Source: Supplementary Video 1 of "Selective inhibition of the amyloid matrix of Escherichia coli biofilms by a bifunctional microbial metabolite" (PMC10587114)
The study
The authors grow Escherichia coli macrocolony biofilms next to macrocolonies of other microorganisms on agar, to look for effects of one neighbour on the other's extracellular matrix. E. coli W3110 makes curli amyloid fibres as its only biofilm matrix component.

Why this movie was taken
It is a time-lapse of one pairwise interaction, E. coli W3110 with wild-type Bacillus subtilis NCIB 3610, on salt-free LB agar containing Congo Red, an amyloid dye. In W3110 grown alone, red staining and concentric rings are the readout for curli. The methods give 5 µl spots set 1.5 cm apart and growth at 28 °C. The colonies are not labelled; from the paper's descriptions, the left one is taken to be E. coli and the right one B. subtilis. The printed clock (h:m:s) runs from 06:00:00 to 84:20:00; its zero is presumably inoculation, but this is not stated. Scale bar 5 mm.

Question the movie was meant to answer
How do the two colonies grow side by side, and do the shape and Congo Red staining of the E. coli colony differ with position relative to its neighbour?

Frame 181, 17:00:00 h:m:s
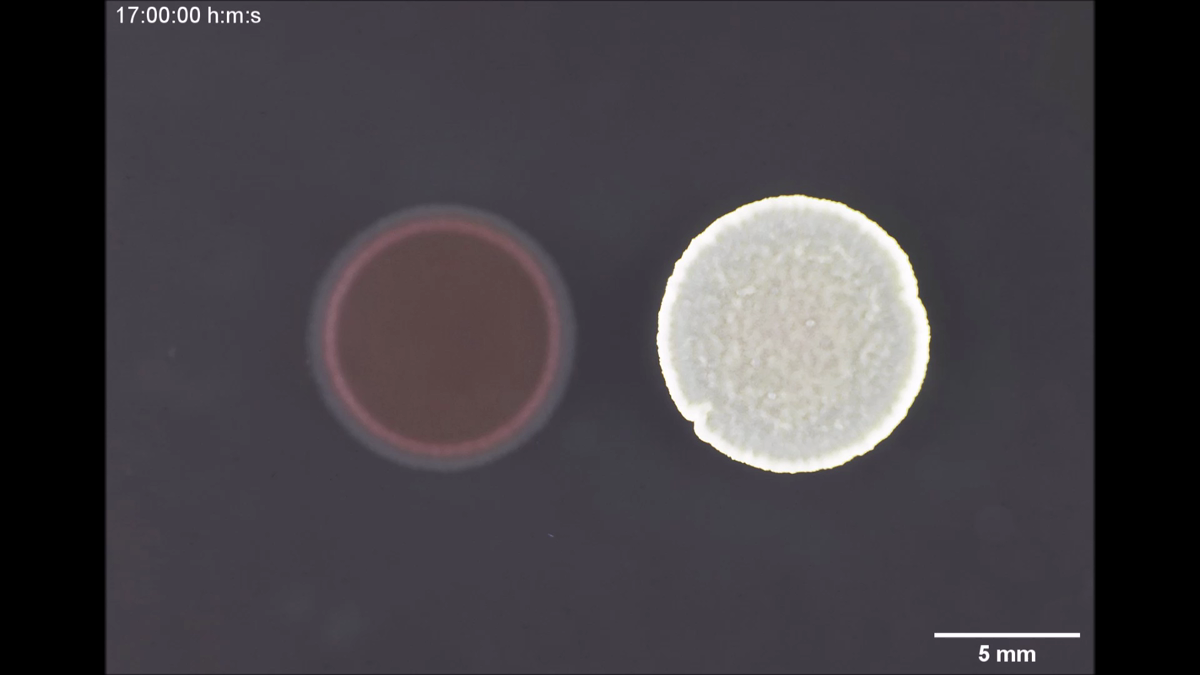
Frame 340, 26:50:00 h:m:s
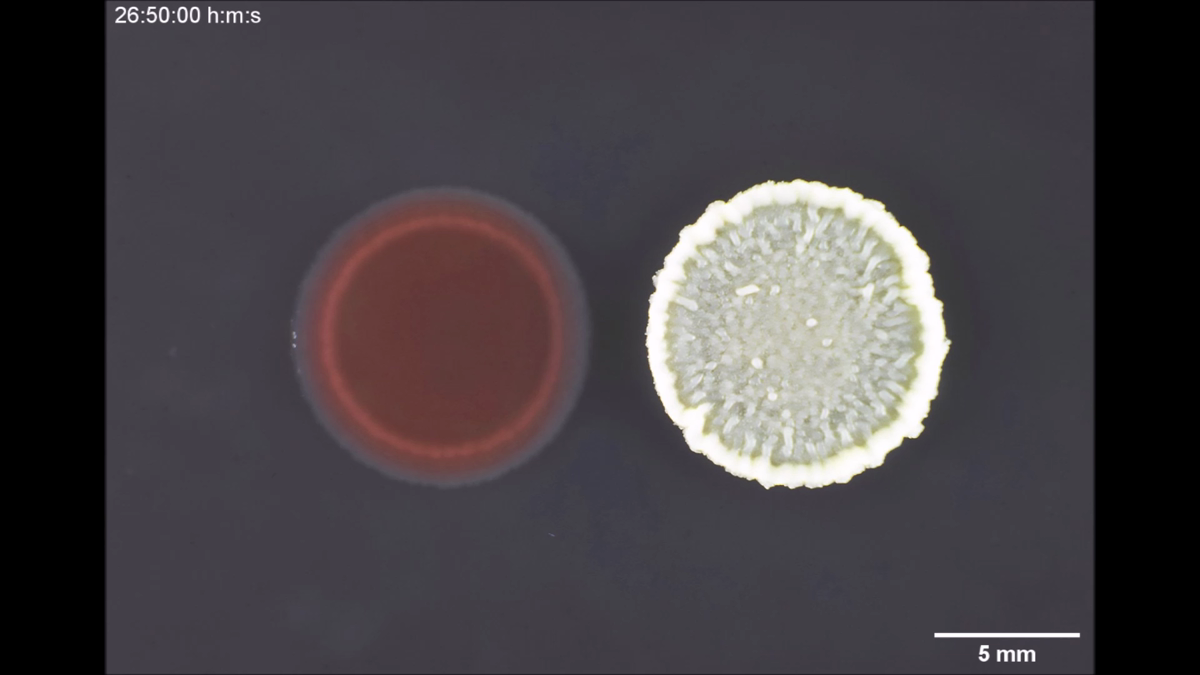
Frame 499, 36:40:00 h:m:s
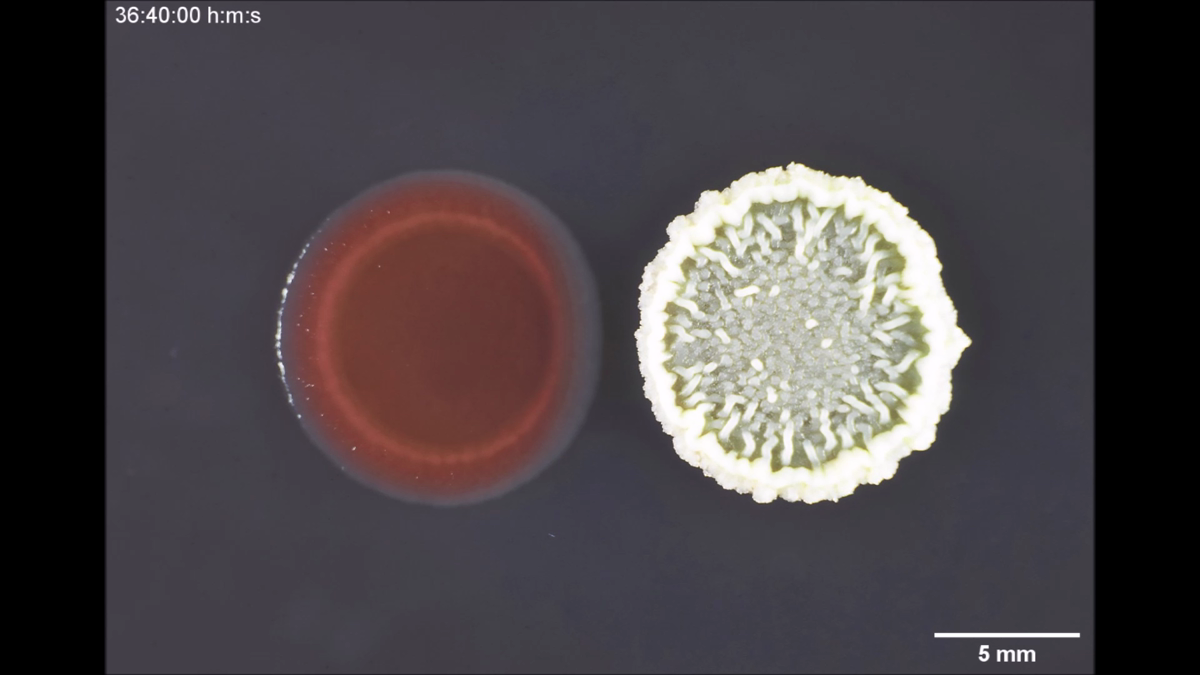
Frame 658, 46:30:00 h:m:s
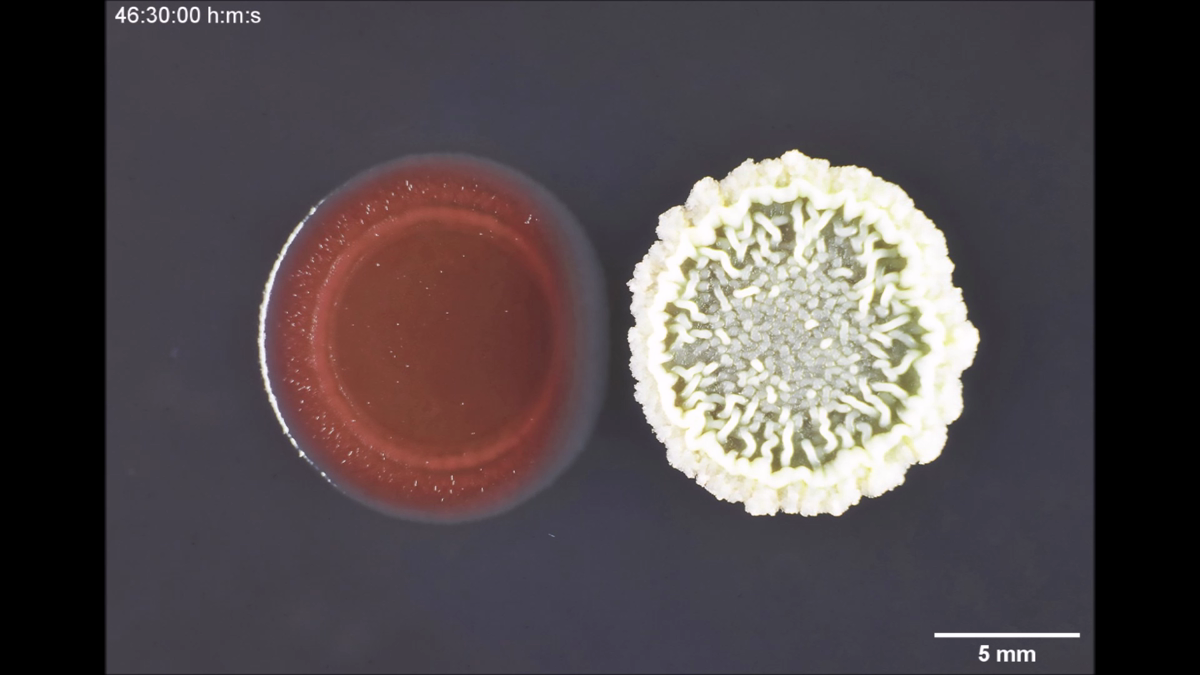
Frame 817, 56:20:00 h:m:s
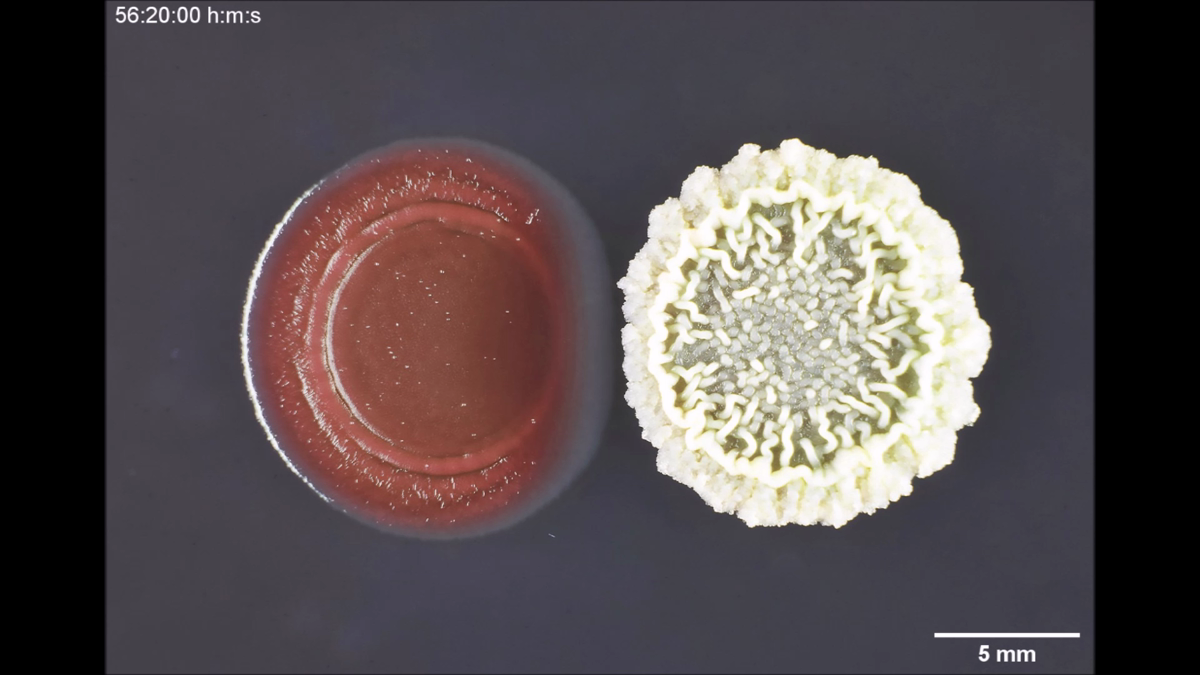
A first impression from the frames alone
Curli staining stops on the facing side before spreading slows and long before contact. Frames: at 17 h E. coli is symmetric. From about 27-30 h the Congo Red front lags only on the facing side, while that edge trails the others by less than about 0.1 mm. A pale crescent of about 1.3 mm is established by 46:30, with bare agar still between the colonies. Knowledge: nutrient limitation and ageing normally promote RpoS/CsgD-driven curli. Inference: the order (matrix first, growth second) and the age of the unstained cells argue against simple starvation or youth. They favour a diffusible effect on curli expression, secretion or assembly. Thin growth could also make the zone look pale.

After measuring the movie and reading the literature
Curli staining lags growth beside a rival
In this one movie, the side of an E. coli colony facing Bacillus subtilis falls behind in laying down its red-staining curli matrix about ten hours before its spreading falls behind by the same distance, and more than a day before the colonies touch, an effect the source paper already shows and attributes to the secreted compound bacillaene.

Two tests the claim needs cannot be run: there is no second movie, and no time-lapse beside a bacillaene-deficient neighbour. One test I could run came out partly against it. By rate, facing growth is already slightly slower than on the flanks at 16-20 h (ratio 0.94), when the stain front is at 0.79. So staining does not fail before spreading slows in the strict sense; both slow early, staining much more.

E. coli W3110 makes one matrix material, curli, which Congo Red stains. The colony spreads from its inoculum rim and a red front normally follows hours behind the edge. On the side facing B. subtilis that front falls behind. In 7 of 7 sectors within 45° of the facing axis, in one colony, the front lags by 0.10 mm some 9-16 h before the edge does; sector means are 19.0 h and 30.4 h. Using the far side as reference moves the onset to 22.9 h but keeps the lead; at a 0.05 mm criterion the lead is only 1.7 h. At 46.5 h about 0.65 mm of bare agar remains, and contact is seen at 66-71 h.

Youth does not explain it. At radius 5.1 mm cells arrive at about 25 h on both sides; the flanks stain by 29.6 h and the facing side not by 55 h. Thin growth is unlikely: red-channel brightness there matches the flanks and only green/blue absorption is missing, though this is a proxy.

Details to correct: onset is about 17-23 h, not 27-30 h; the front stops only at about 41 h; the edge trails by 0.54 mm at the end of the window; the crescent is 0.8-1.2 mm by threshold.

The cause is not visible in the movie. The paper supplies it: no pale zone beside a pksL neighbour, reproduction by supernatant and purified bacillaene, curli genes not turned down, no rescue by a synthetic promoter, CsgA found when agar is included, blocked polymerisation in vitro. That narrows the reader's options to assembly. Whether the growth slowing is bacillaene or nutrient competition is open (inference).

The paper cites this video, says inhibition needs no contact, and states and draws matrix first, growth second. The nearest other paper opened, on Salmonella, concerns mixed cultures. What remains new is unplotted timing from one colony pair. Real, but already explained; scored low.

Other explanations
Nutrient depletion by the neighbour. For: facing spreading slows, slightly from 16-20 h and clearly after 24-28 h, and the paper suggests depletion helps induce RpoS. Against: a pksL neighbour, which should also deplete nutrients, leaves staining normal, and curli genes are not turned down. As cause of missing stain 0.02; of growth slowing about 0.4.

Stain merely follows slowed growth. For: both rates fall together. Against: slowed spreading with an unchanged staining delay should slow the front later than the edge, whereas the front slows more at once (0.79 v 0.94 at 16-20 h), and cells the same age stay unstained. 0.03.

Thin growth looks pale. Against: red-channel brightness is similar to flanks; section shows a curli-free cell layer. Viability counts were OD-normalised, so they do not test thickness. Not directly tested here. 0.03.

Reduced curli transcription. Against: reporter fusions, CsgD blot, synthetic promoter. 0.02.

Shadow or display processing from the bright neighbour (frames were batch-adjusted in Photoshop). For: facing agar is darker. Against: lag survives agar normalisation and log-ratio. 0.02 for the crescent; it could move the earliest onset by a couple of hours.

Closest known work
PMC10587114 (source, opened; text offsets 0-60,000, all figures, Supplementary Figs 1-4). Same: the movie, the crescent before contact, the diffusible cause, assembly as target, matrix-then-growth order. Left as new: only the timing and rates.

PMC9769773 (opened, passages only), nearest other paper: B. subtilis PS-216 bacillaene inhibits Salmonella growth and biofilm. Differs: mixed static cultures; in the passages read, no curli effect separated from growth.

PMC9430781 (search abstract only, not opened): bacillaene and bacilysin against Campylobacter jejuni in mixed biofilms; no curli.

PMC4618944 (search abstract only, not opened): Congo Red binds curliated E. coli and can compare whole-cell curliation; supports the readout only.

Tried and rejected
First geometry and scale: centre mis-fitted, bar row wrong (130 px); redone in a check. First edge tracker jumped to internal ridges after about 50 h; replaced by a constrained tracker. Far side rejected as main reference because of glints, but run as a check: onset 3-4 h later, same lead. Peak red rejected as onset measure (18.7-44 h). 'Spreading unaffected while staining fails' rejected after the rate test. Retreat of the facing edge after about 57 h not claimed: B. subtilis enters the search window. Literature searches found no other paper on E. coli curli beside B. subtilis.

